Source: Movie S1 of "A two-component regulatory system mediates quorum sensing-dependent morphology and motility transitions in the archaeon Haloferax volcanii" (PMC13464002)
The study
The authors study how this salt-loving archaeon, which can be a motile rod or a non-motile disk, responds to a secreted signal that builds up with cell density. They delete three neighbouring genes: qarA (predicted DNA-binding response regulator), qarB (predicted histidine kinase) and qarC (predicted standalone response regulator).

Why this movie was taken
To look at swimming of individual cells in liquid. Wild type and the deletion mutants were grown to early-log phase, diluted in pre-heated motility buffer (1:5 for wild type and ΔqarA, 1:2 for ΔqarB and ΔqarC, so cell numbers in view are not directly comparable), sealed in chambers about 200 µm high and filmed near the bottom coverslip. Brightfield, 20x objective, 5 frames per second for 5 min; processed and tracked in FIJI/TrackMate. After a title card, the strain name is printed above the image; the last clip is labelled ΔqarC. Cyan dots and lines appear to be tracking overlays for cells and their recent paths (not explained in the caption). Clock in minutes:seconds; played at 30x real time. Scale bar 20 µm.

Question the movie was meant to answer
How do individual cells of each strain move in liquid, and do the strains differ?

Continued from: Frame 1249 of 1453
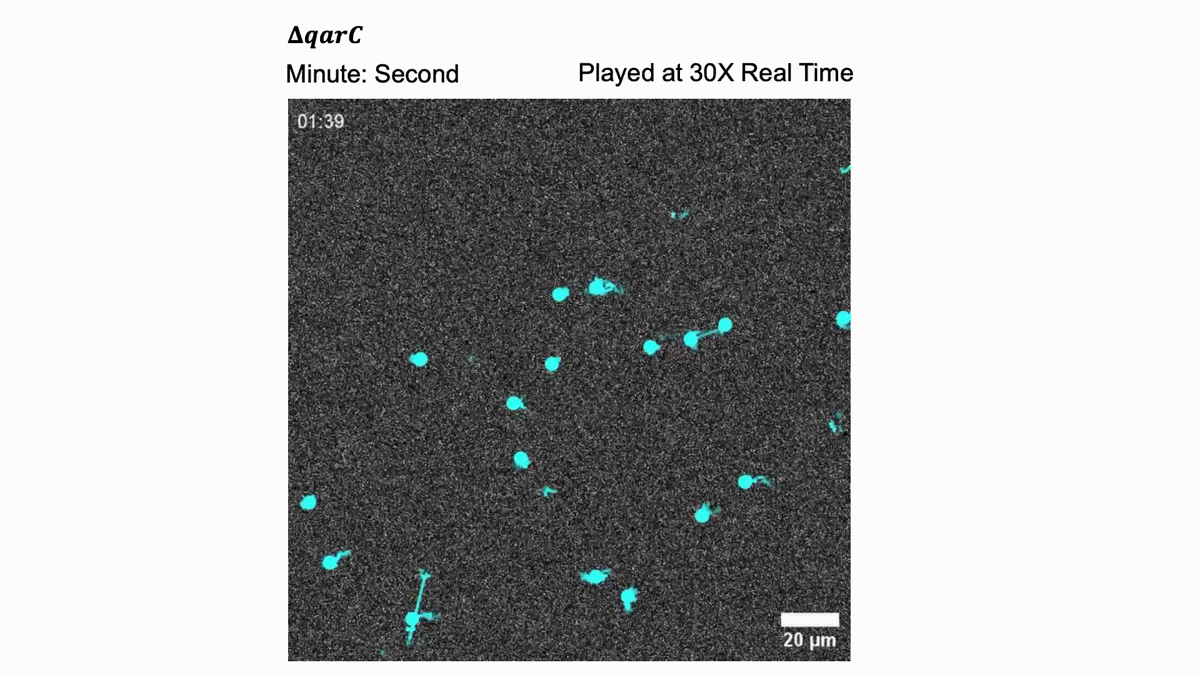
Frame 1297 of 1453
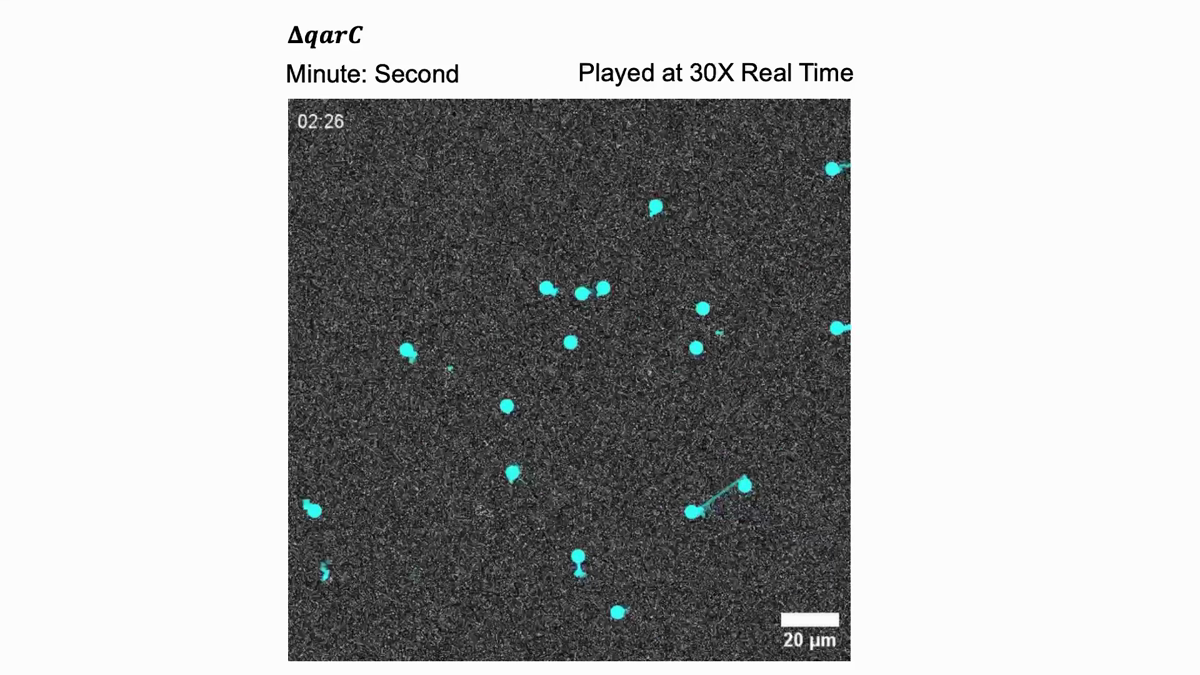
ΔqarC cells remain without sustained thrust almost to the end of their clip, so the defect has now lasted nearly two and a half minutes. Between 01:39 and 02:26, most cells that can be followed shift only about 1–6 µm and the farthest about 9 µm, whereas a wild-type swimmer at 3 µm/s would have gone about 140 µm. Brownian motion could cover these distances. The slow common drift also continues, although a cell near the left edge moves slightly against it.

The apparent fast tracks keep failing as swims. Cells sit at both ends of the lower-left straight link at 01:54, and a new link of about 20 µm at lower right joins two slow neighbours, both detected at 02:18 and 02:26.

So ΔqarC and ΔqarB share a loss of swimming that ΔqarA does not. A QarB–QarC route acting independently of QarA remains the simplest guess, but these tracks cannot tell whether it controls archaellum assembly, motor activity or the switch to disks.

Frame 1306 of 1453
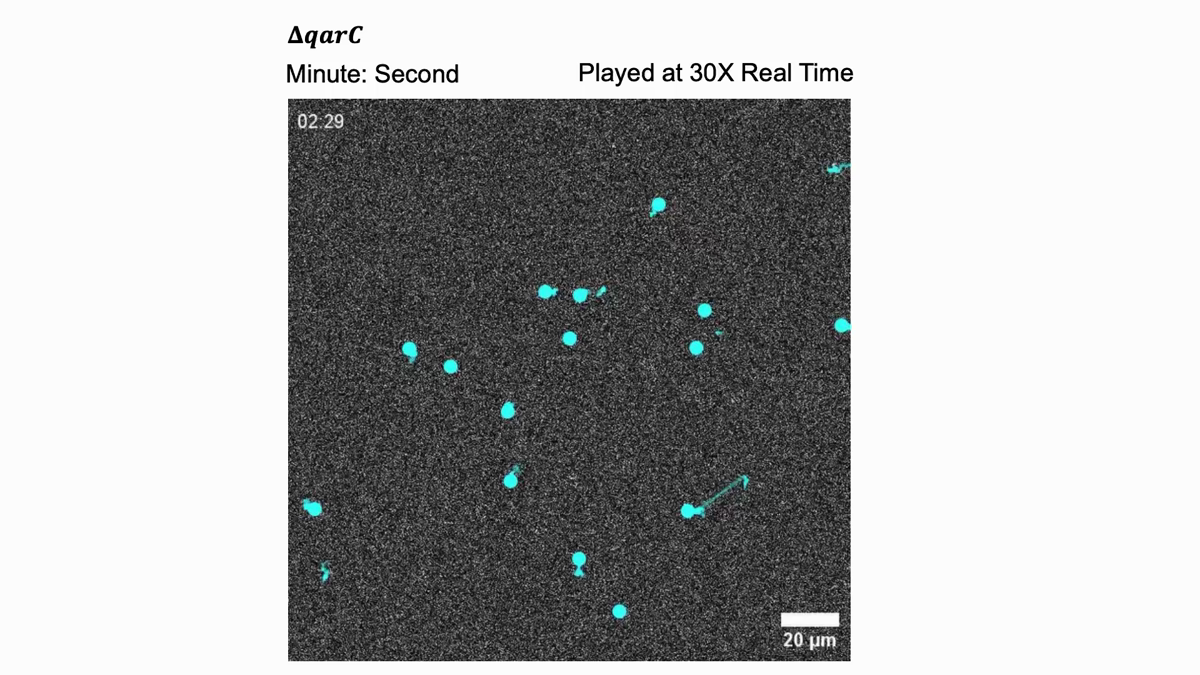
ΔqarC cells reach the end of their clip still jiggling without thrust. In the last 3 s or so, most shift only about 1-2 µm and the farthest about 3 µm, in mixed directions, where a vigorous wild-type swimmer would cover about 9 µm. Alone, so short a step could not exclude slow swimmers. However, over the preceding 47 s cells moved only about 1-6 µm, so displacement grows far more slowly than time. That is the signature of diffusion, whereas steady propulsion would have carried cells roughly fifteen times as far. The common drift is too slow to stand out here.

Three markers drop out and one returns on an existing short track, probably as cells cross focus or detections fail. After 02:29 the image is held, so the stillness is not arrest.

Across the clips, swimming appears to need QarB and QarC but not QarA. Imaging archaella and cell shape, and deleting qarA together with qarB or qarC, would test whether the QarB-QarC route truly bypasses QarA.

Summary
*Haloferax volcanii* swims by turning ATP-powered archaella. Wild-type cells (00:00-02:29 on their clip's clock) made smooth, individually directed runs, the vigorous ones near 2.5-3.5 µm/s. Others moved at 0.6-1.5 µm/s, and some paused, probably reversed, or barely moved. ΔqarA cells swam similarly: one ran about 145 µm at 2.5-2.9 µm/s (00:08-01:01), and another circled before breaking out (about 00:34-00:46). A few only jiggled.

The few ΔqarB cells showed no directed swimming through 02:29, ending within about 3-8 µm of their 00:13 positions. About 20 ΔqarC cells behaved alike: those followable from 00:00 to 02:29 ended about 8-20 µm away, mostly shifted to one side at about 0.08 µm/s. In both strains squared displacement grew roughly in proportion to time once drift was removed, as expected for Brownian motion, whereas wild-type and ΔqarA movement grew much faster.

Early-log swimming therefore depends on QarB and QarC but not QarA. The kinase and standalone regulator may act together to favour motility, but the tracks cannot separate missing archaella, idle motors and early conversion to disks.

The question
The movie answers this partly: the large contrast is clear, but its cause and finer differences are not. Wild-type and ΔqarA cells swim in persistent, mixed-direction runs (wild type, frames 316-424; ΔqarA, frames 625-700). ΔqarB and ΔqarC cells only wander (frames 865-1129 and 1129-1306). Over 12 s, more than half of followed wild-type and ΔqarA displacements exceed 8 µm, and none do in ΔqarB or ΔqarC. Drift cannot explain the mixed headings of the swimmers, and apparent fast ΔqarC moves are probably tracker links between neighbours.

ΔqarC is supported by many cells, ΔqarB by only a few, so rare swimmers remain possible there. Subtle ΔqarA changes could be missed. Each clip ends at 02:29 although filming lasted 5 min, so absolute speeds depend on the clock being right.

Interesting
1. QarB and QarC may support motility without QarA, because losing either abolishes swimming while losing QarA does not. QarB might instead restrain an inhibitory QarA, with QarC needed in that route. I am confident of the contrast, not the wiring. Test ΔqarAΔqarB and ΔqarAΔqarC swimming, complementation, phosphosite mutants, archaella and cell shape; also ask whether ΔqarA cells still stop swimming at high density.

2. A ΔqarA cell circled in a tight loop up to about 10 µm across, then left on a wider arc bending the opposite way. Drag near the coverslip could cause the circling, and in a flagellated bacterium reversing filament rotation flips the turning sense (PMC7834020), so this may be a motor switch. Confidence is moderate to low: one cell, unknown depth. Film wild type and ΔqarA in three dimensions at set distances from glass.

3. Wild-type cells seemed to stop and reverse, for example near 01:19-01:25 and 02:06, suggesting motor switching. In other work wild-type cells reversed often and swam at two speeds, about 2.2 and 4.2 µm/s, probably forward and reverse (PMC6509185), so some of the speed spread here may reflect direction. Confidence is moderate, since detections sometimes dropped out and at least one sharp corner was probably a tracker link. Label archaella, image faster, and compare chemotaxis mutants such as ΔcheW or ΔcheY.

